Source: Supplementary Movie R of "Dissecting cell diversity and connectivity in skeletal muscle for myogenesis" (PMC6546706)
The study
The authors separate cells from hind-limb muscles of 6–8-week-old male C57BL/6 mice by how fast they stick to collagen-coated dishes. They grow the rapidly adhering cells (RACs, earlier described as fibroblast-like) and the slowly adhering myogenic progenitor cells (MPCs), alone or mixed, as 3D organoids in Matrigel, and ask what RACs do in muscle formation.

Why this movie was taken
It is one of three matching recordings (MPCs alone, RACs alone, both together) used to compare organoid movement. This one shows RACs alone, seeded in a droplet with 50% Matrigel, kept 24 h in growth medium and then in differentiation medium, about 2 weeks in all. It is a single bright-field view, described as ×40, with no fluorescent marker; colours do not report any molecule. No clock is printed and the frame interval is not given. The yellow bar at lower right is a scale bar; its printed value is too small to read with confidence.

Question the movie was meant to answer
Does an organoid made only of RACs show any contraction after two weeks, and if so, where and how strongly?

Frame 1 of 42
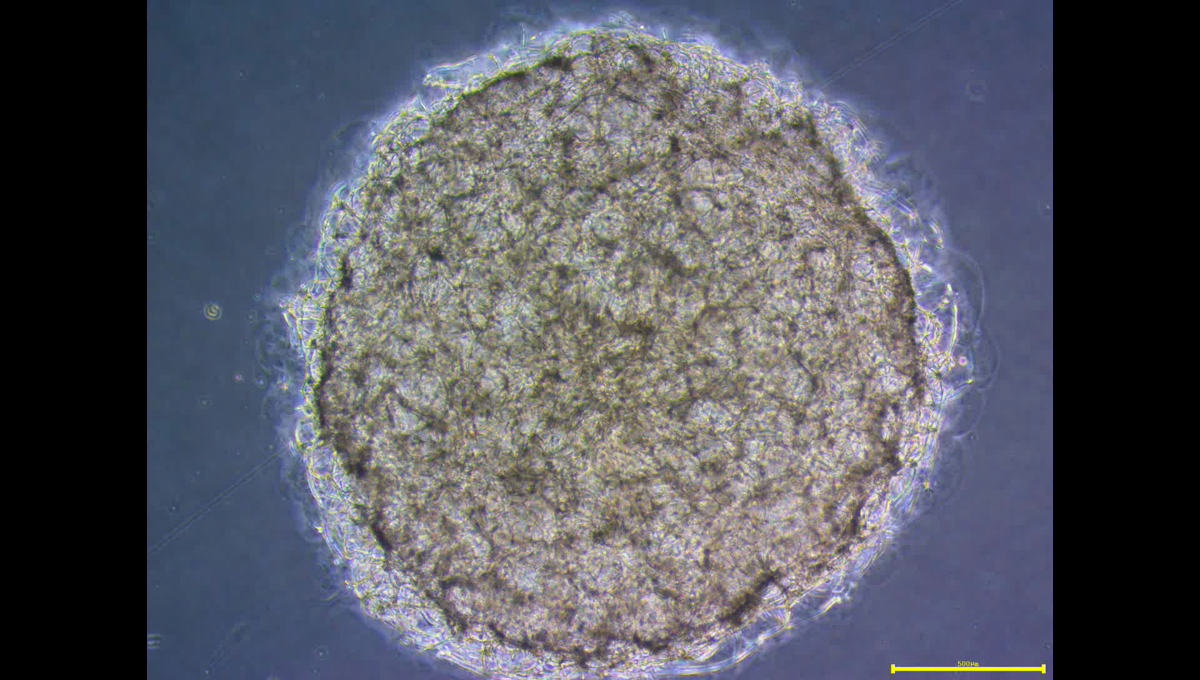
The organoid is a two-week-old tissue built only from rapidly adhering muscle cells, which have spread, joined and probably remodelled the Matrigel droplet they were seeded in. They fill a roughly round body with a dense meshwork of thin, interlaced cells. Darker strands and a dark, broken rim mark where cells and matrix are probably packed thickest, since unstained tissue blocks light mainly by its thickness. Outside that rim lies a looser, more transparent border, where long, spindle-shaped cells run mostly along the circumference. Faint rounded lobes beyond them may be leftover gel or very thin cell sheets.

In muscle, fibroblast-like cells normally make and tension the matrix around fibres. Their actomyosin pulls slowly, over minutes to hours, and can compact a gel. A twitch is different: it needs myotubes with sarcomeres, triggered by calcium release, and shortens and relaxes within about a second or less. The recording therefore tests whether this population holds cells able to twitch, either because some RACs are myogenic or because a few progenitors were carried over during separation.

Slender border cells could be fibroblasts or thin myotubes; shape alone cannot separate them. This single frame shows an intact, cell-rich organoid, but not yet whether any part contracts.

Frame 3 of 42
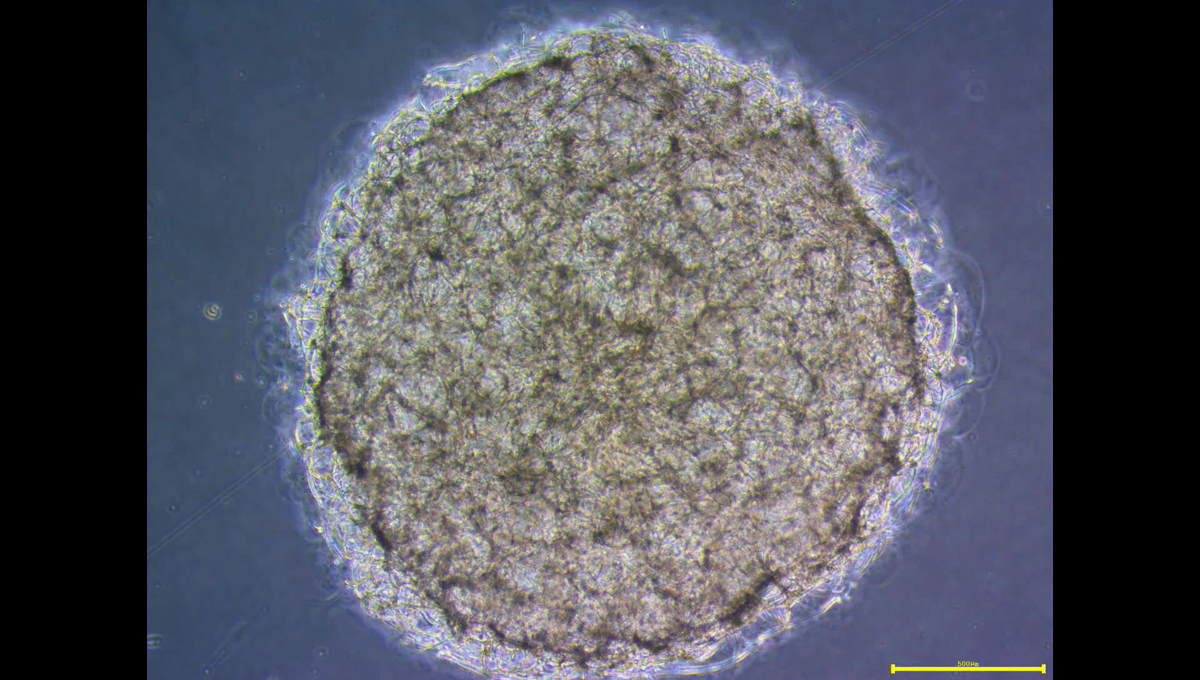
The organoid stays mechanically quiet over these first frames. The dark rim, the dense knots inside it and the slender border cells all keep their positions relative to one another, and the border neither narrows nor bulges. The slightly crisper meshwork comes from image quality, not from cells rearranging.

A twitching myotube would tug on the cells and matrix it is anchored to, so neighbouring strands would shift together and then spring back. No such local pull appears. The tissue could still be under steady tension: actomyosin in fibroblast-like cells can hold a balanced load on the matrix without any visible movement.

This stillness does not yet show that RACs cannot contract. Cultured myotubes often rest between spontaneous twitches, and with the frame interval unknown, this stretch may fall within such a pause. A very weak contraction deep in this thick tissue could also go unseen.

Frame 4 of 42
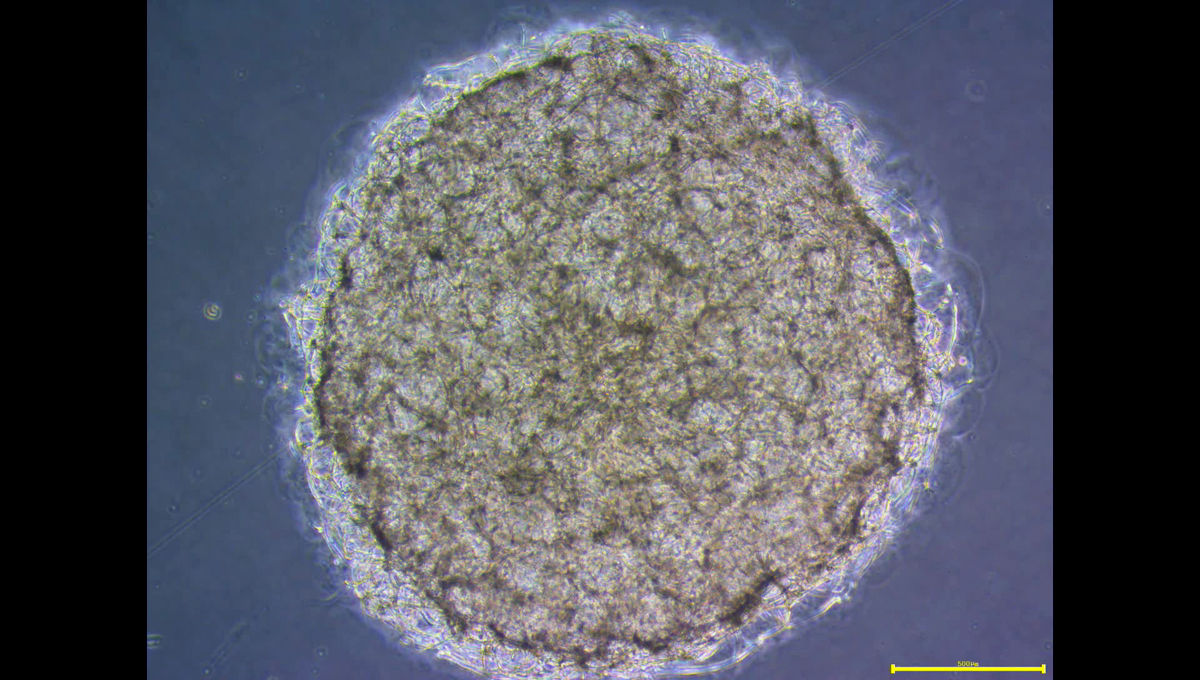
The organoid stays at rest: no group of RACs visibly shortens or pulls on its neighbours between these two frames. Along the flank compared most closely, the dense knots just inside the rim, the rim itself and the small wedge of slender cells jutting from the border all keep their spacing. The tissue edge also holds its distance from the small particles lying outside it, so the organoid has neither drawn inward nor shifted as a whole.

That wedge is a useful place to watch. Its cells lie in thin, loosely packed tissue, which probably resists less than the dense core, so even a weak twitch nearby should bend or displace them. Their stillness argues against a contraction at this edge at this moment, but one more quiet interval cannot separate cells that lack working sarcomeres from myotubes that are simply between twitches.

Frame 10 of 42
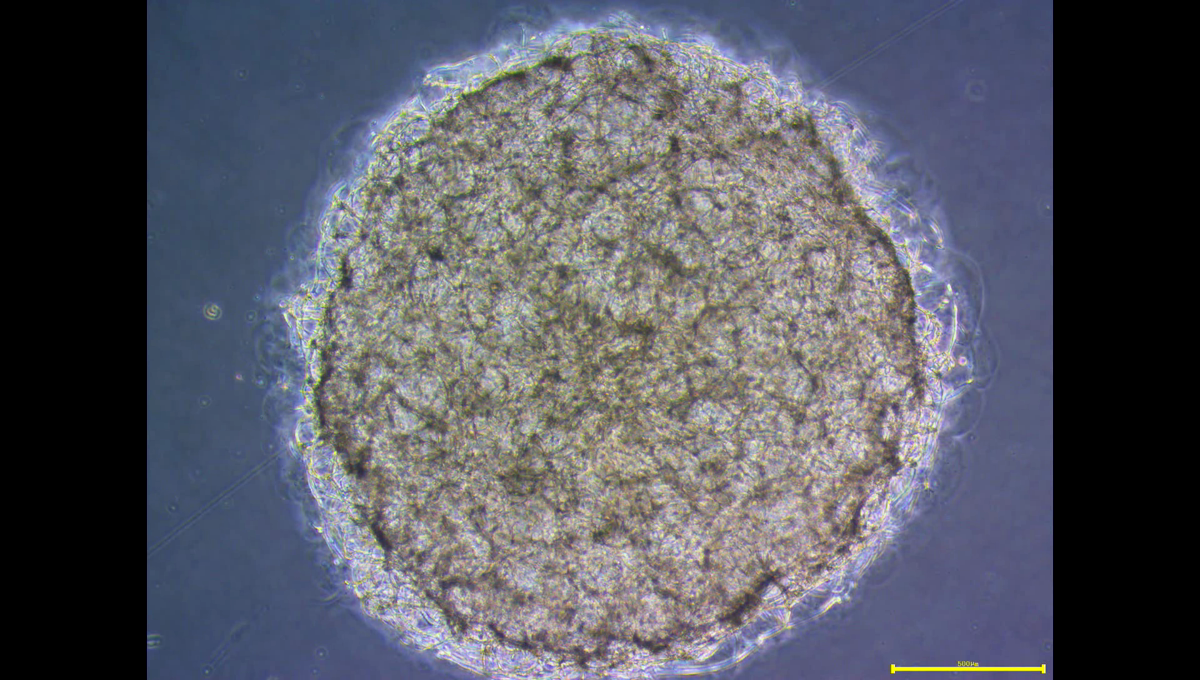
The RACs remain at rest: across seven consecutive frames, no part of the organoid shortens and springs back. The slender border cells, the dark rim and the knots within the meshwork keep their spacing at every step, so this is not a case of a twitch that had already relaxed by the last frame.

This weakens one possibility in particular. If many myotubes were joined end to end or through shared matrix and beat often, their pull should have spread through the meshwork and moved the rim. Any contractile cells here are therefore probably few, weak, poorly anchored or rarely active. The tissue also shows no slow inward creep, which fits a cell network whose steady pull is balanced by the stiffness of its matrix, although the recording may simply be too short to reveal fibroblast-type compaction.

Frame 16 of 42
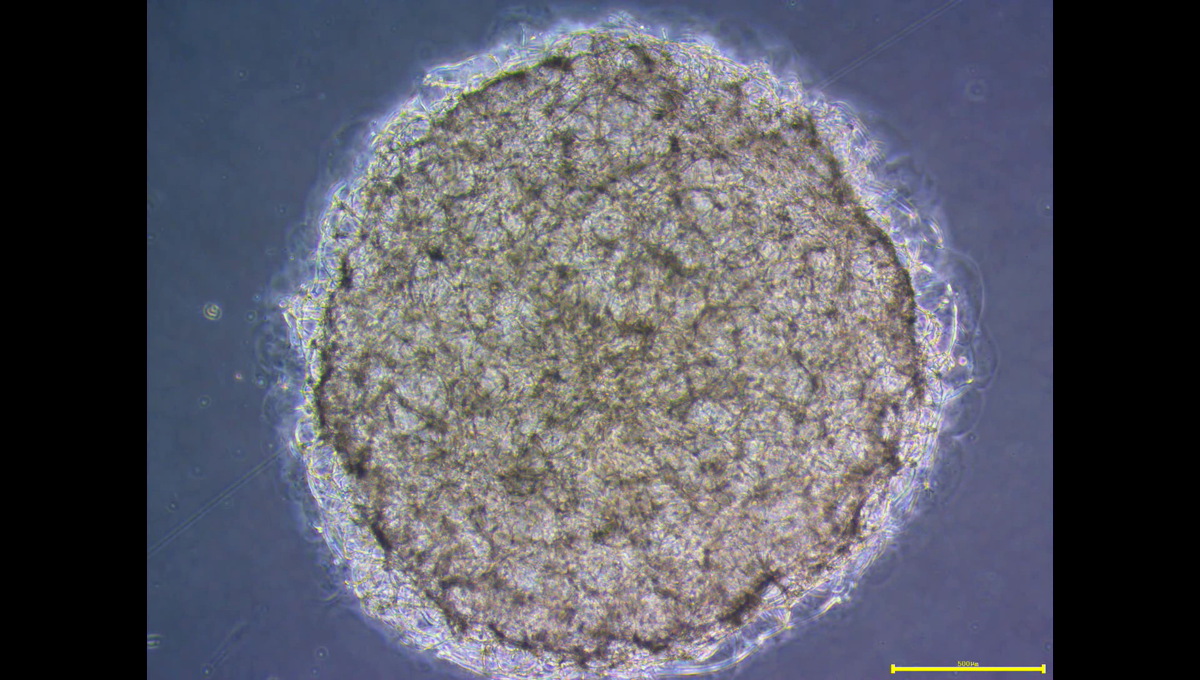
The RAC organoid stays mechanically quiet, with no twitch and no slow tightening across this stretch. The most informative cells are the slender ones bundled along the circumference of one flank. If they were active myotubes, shortening along their length should pull the curved border inward or drag on the dark rim beside it, yet the bundle, the rim and the gaps between them keep their shape at every step. The delicate rounded lobes outside the border also hold their outline, so nothing is tugging on this soft, probably gel-rich fringe.

This extends the earlier reading without changing it: coordinated, frequent beating is now less likely, while rare or weak twitching remains possible. Scale matters here. The bar marks 500 µm, so the organoid is about 2.2 mm wide. A pull that moved a patch of meshwork about 100 µm across by 1–2 µm would show at this scale, and none does; a single thin myotube that shortened without dragging its neighbours could still escape notice.

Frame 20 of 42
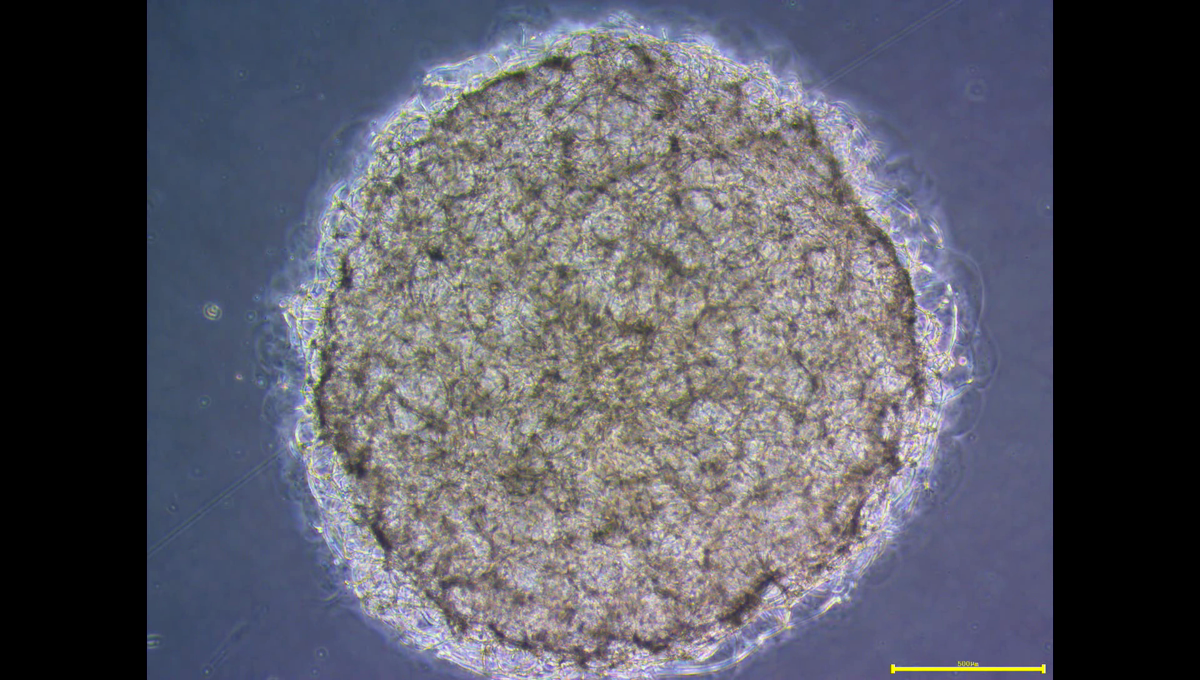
The RAC organoid shows no visible contraction in this interval either, so nearly half the recording has passed without a twitch. The most telling cells now are the thin ones that bridge open gaps in the border, including those in the small wedge on one flank. Each works like a strut between two anchor points: if a neighbour shortened, the strut would bend, slacken or swing. Here they keep their shape and attachments at every step, and the dark rim behind them stays in place.

Such bridging cells are probably held under steady actomyosin tension, as stromal cells often are when they span gaps in a soft matrix, but a still image of a straight cell cannot measure that force. The continued rest fits a mainly fibroblast-like tissue without an active contractile network. It does not exclude a few immature or silent myotubes, because cells can fuse and elongate before their sarcomeres and calcium release are ready to drive twitching.

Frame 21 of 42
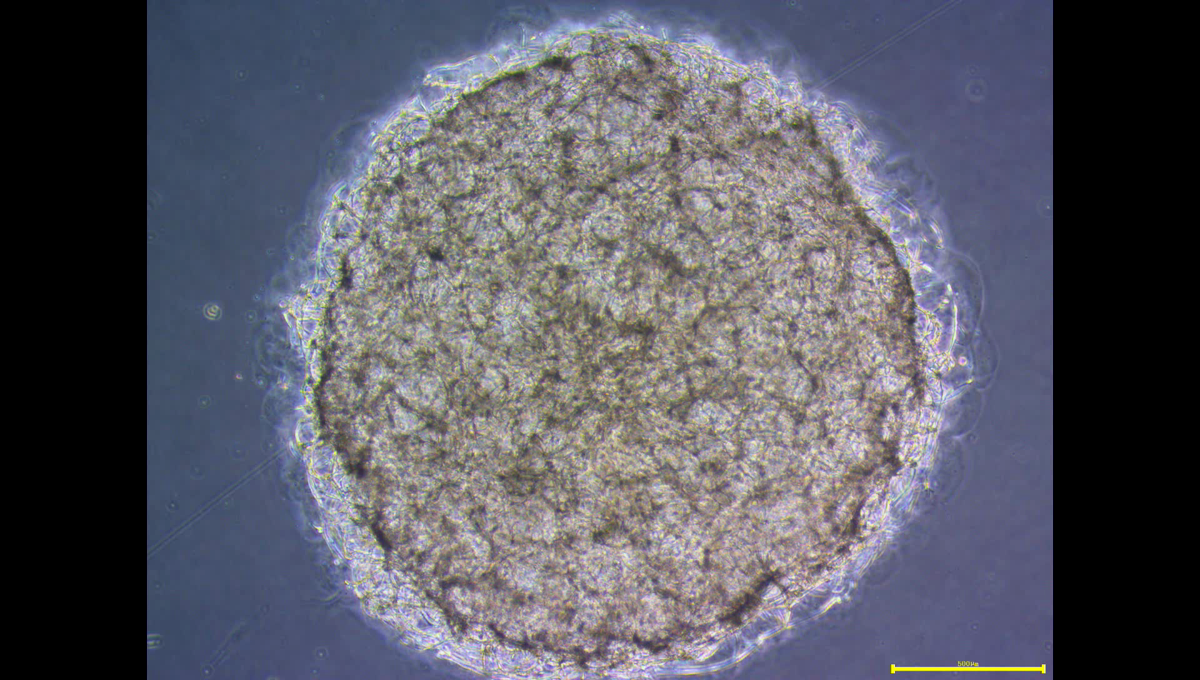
The RAC organoid is still at rest at the midpoint of the recording, with no visible twitch between these two frames. On the flank where the border is most open, a long, straight, highly refractile cell lies along the circumference, with a small rounded cell close to one end. The rounded cell is probably loosely held, so it should act as a passive tracer and shift if the long cell or its neighbours shortened. Both keep their places relative to each other, the dark rim and the thin outer lobe. The slightly softer meshwork comes from image quality, not from cells relaxing or moving out of focus.

The long cell's shape would suit either a thin myotube or a stretched fibroblast. Its stillness shows only that it is not contracting now, so the earlier reading stands: contractile cells are absent, silent or too weak to see here.

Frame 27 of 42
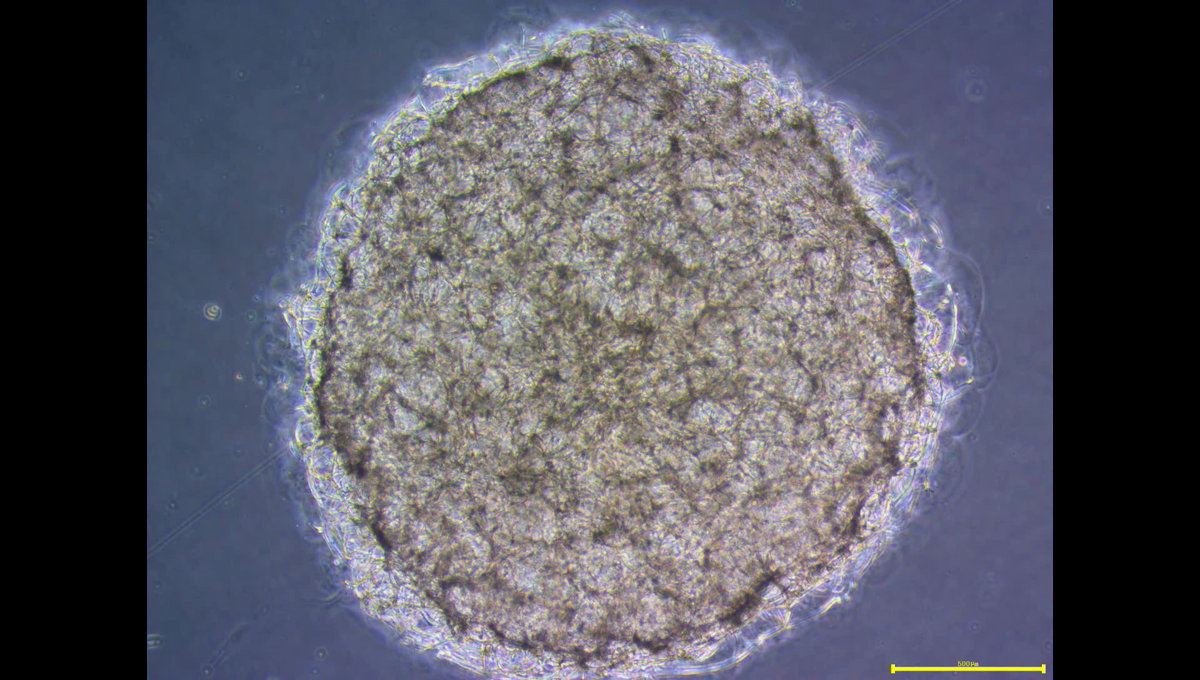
The RAC organoid stays at rest through this interval too, with no part shortening and recoiling at any step. The dark knot inside the rim, the oblique strand deeper in the meshwork and the wedge of border cells hold their spacing from one another. They also hold their distance from the small particles outside the tissue, so neither a local pull nor a whole-tissue shift is visible.

The interior strand adds something to the border evidence. If it contained aligned, active myotubes, shortening should draw its ends together or distort the clearer patches of meshwork beside it, and neither happens. It is more probably a ridge of packed stromal cells and matrix, or myotubes that are immature or silent. With about two-thirds of the recording now quiet, regular spontaneous twitching looks still less likely. Without a stimulus or a sarcomere marker, though, stillness cannot show whether any cells here have the machinery to contract.

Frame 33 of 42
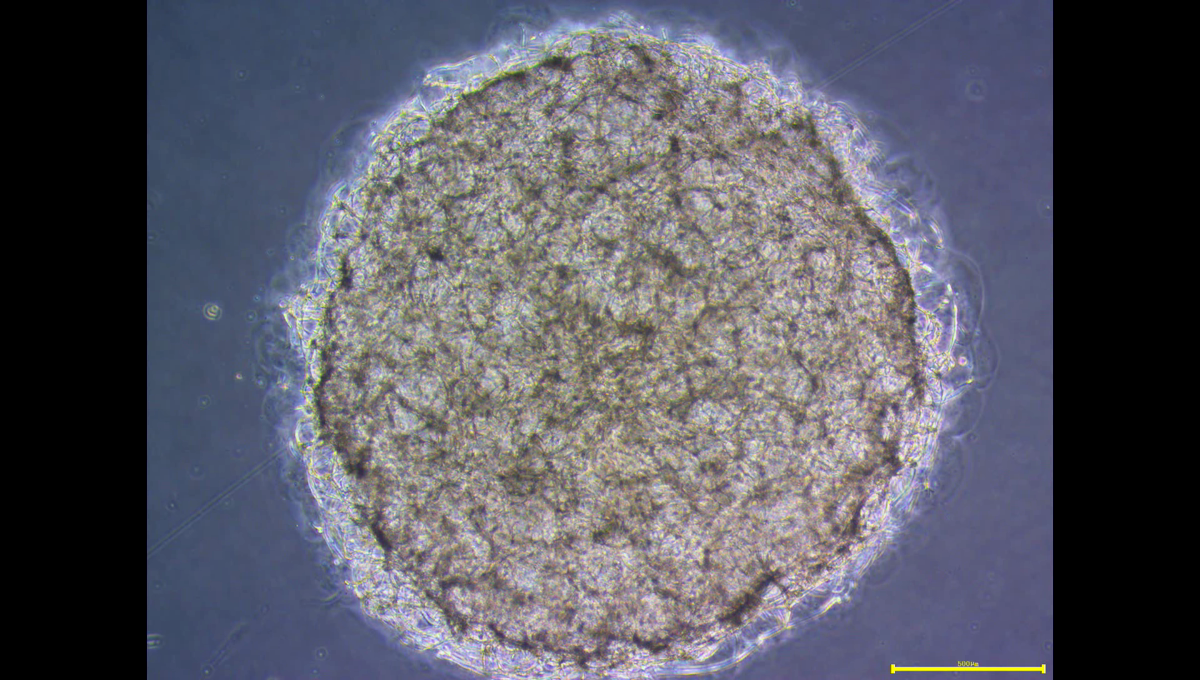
The RAC organoid remains at rest, with no twitch or slow tightening at any step. Along one flank the border pinches to a narrow neck between two wider, cell-filled stretches. Shortening of the cells on either side should open, close or bend this thin link, yet the neck, the dark rim behind it and the clear patch deeper in the meshwork keep their spacing. The tissue edge also holds its place against a straight mark in the background, probably a scratch on the dish, so the organoid is neither creeping nor sliding over its support.

The larger particles outside the tissue do not drift either, so they have probably settled on the dish or in thin gel. That makes them good position references, but poor detectors of fluid stirred by a weak twitch. The balance still favours a mainly stromal tissue holding steady tension, with any myotubes rare, silent or immature.

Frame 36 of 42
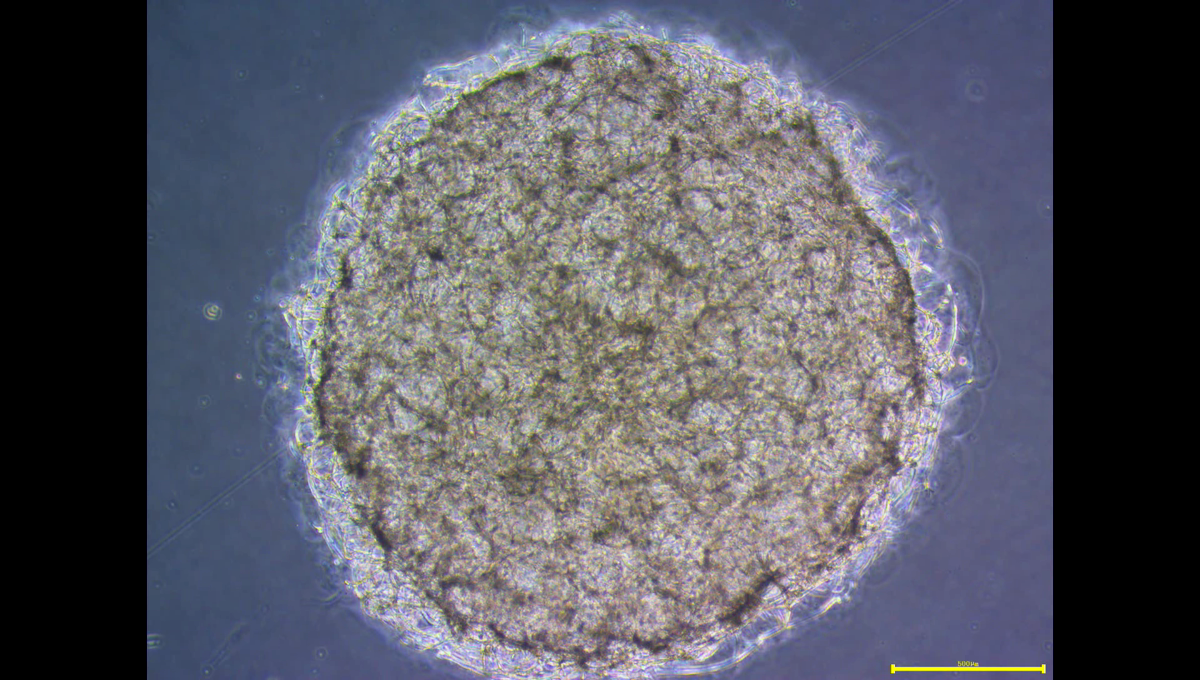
The RAC organoid stays at rest, with no twitch or recoil at any step. On the open flank, a branched strand in the meshwork gives a fresh test: its arms meet at a junction, so shortening in any one of them should pull that point sideways. The junction holds its place relative to the clear patches around it, and the dark rim and the long border cell with its rounded neighbour do not shift either.

The border cells also show no crawling and no visible extension or withdrawal of processes. Fibroblasts in other cultures typically migrate by roughly tens of micrometres per hour, so either these cells are settled in their matrix after two weeks or, more probably, the recording covers only seconds to minutes. In that case, its stillness argues against frequent twitching but says little about slow stromal remodelling.

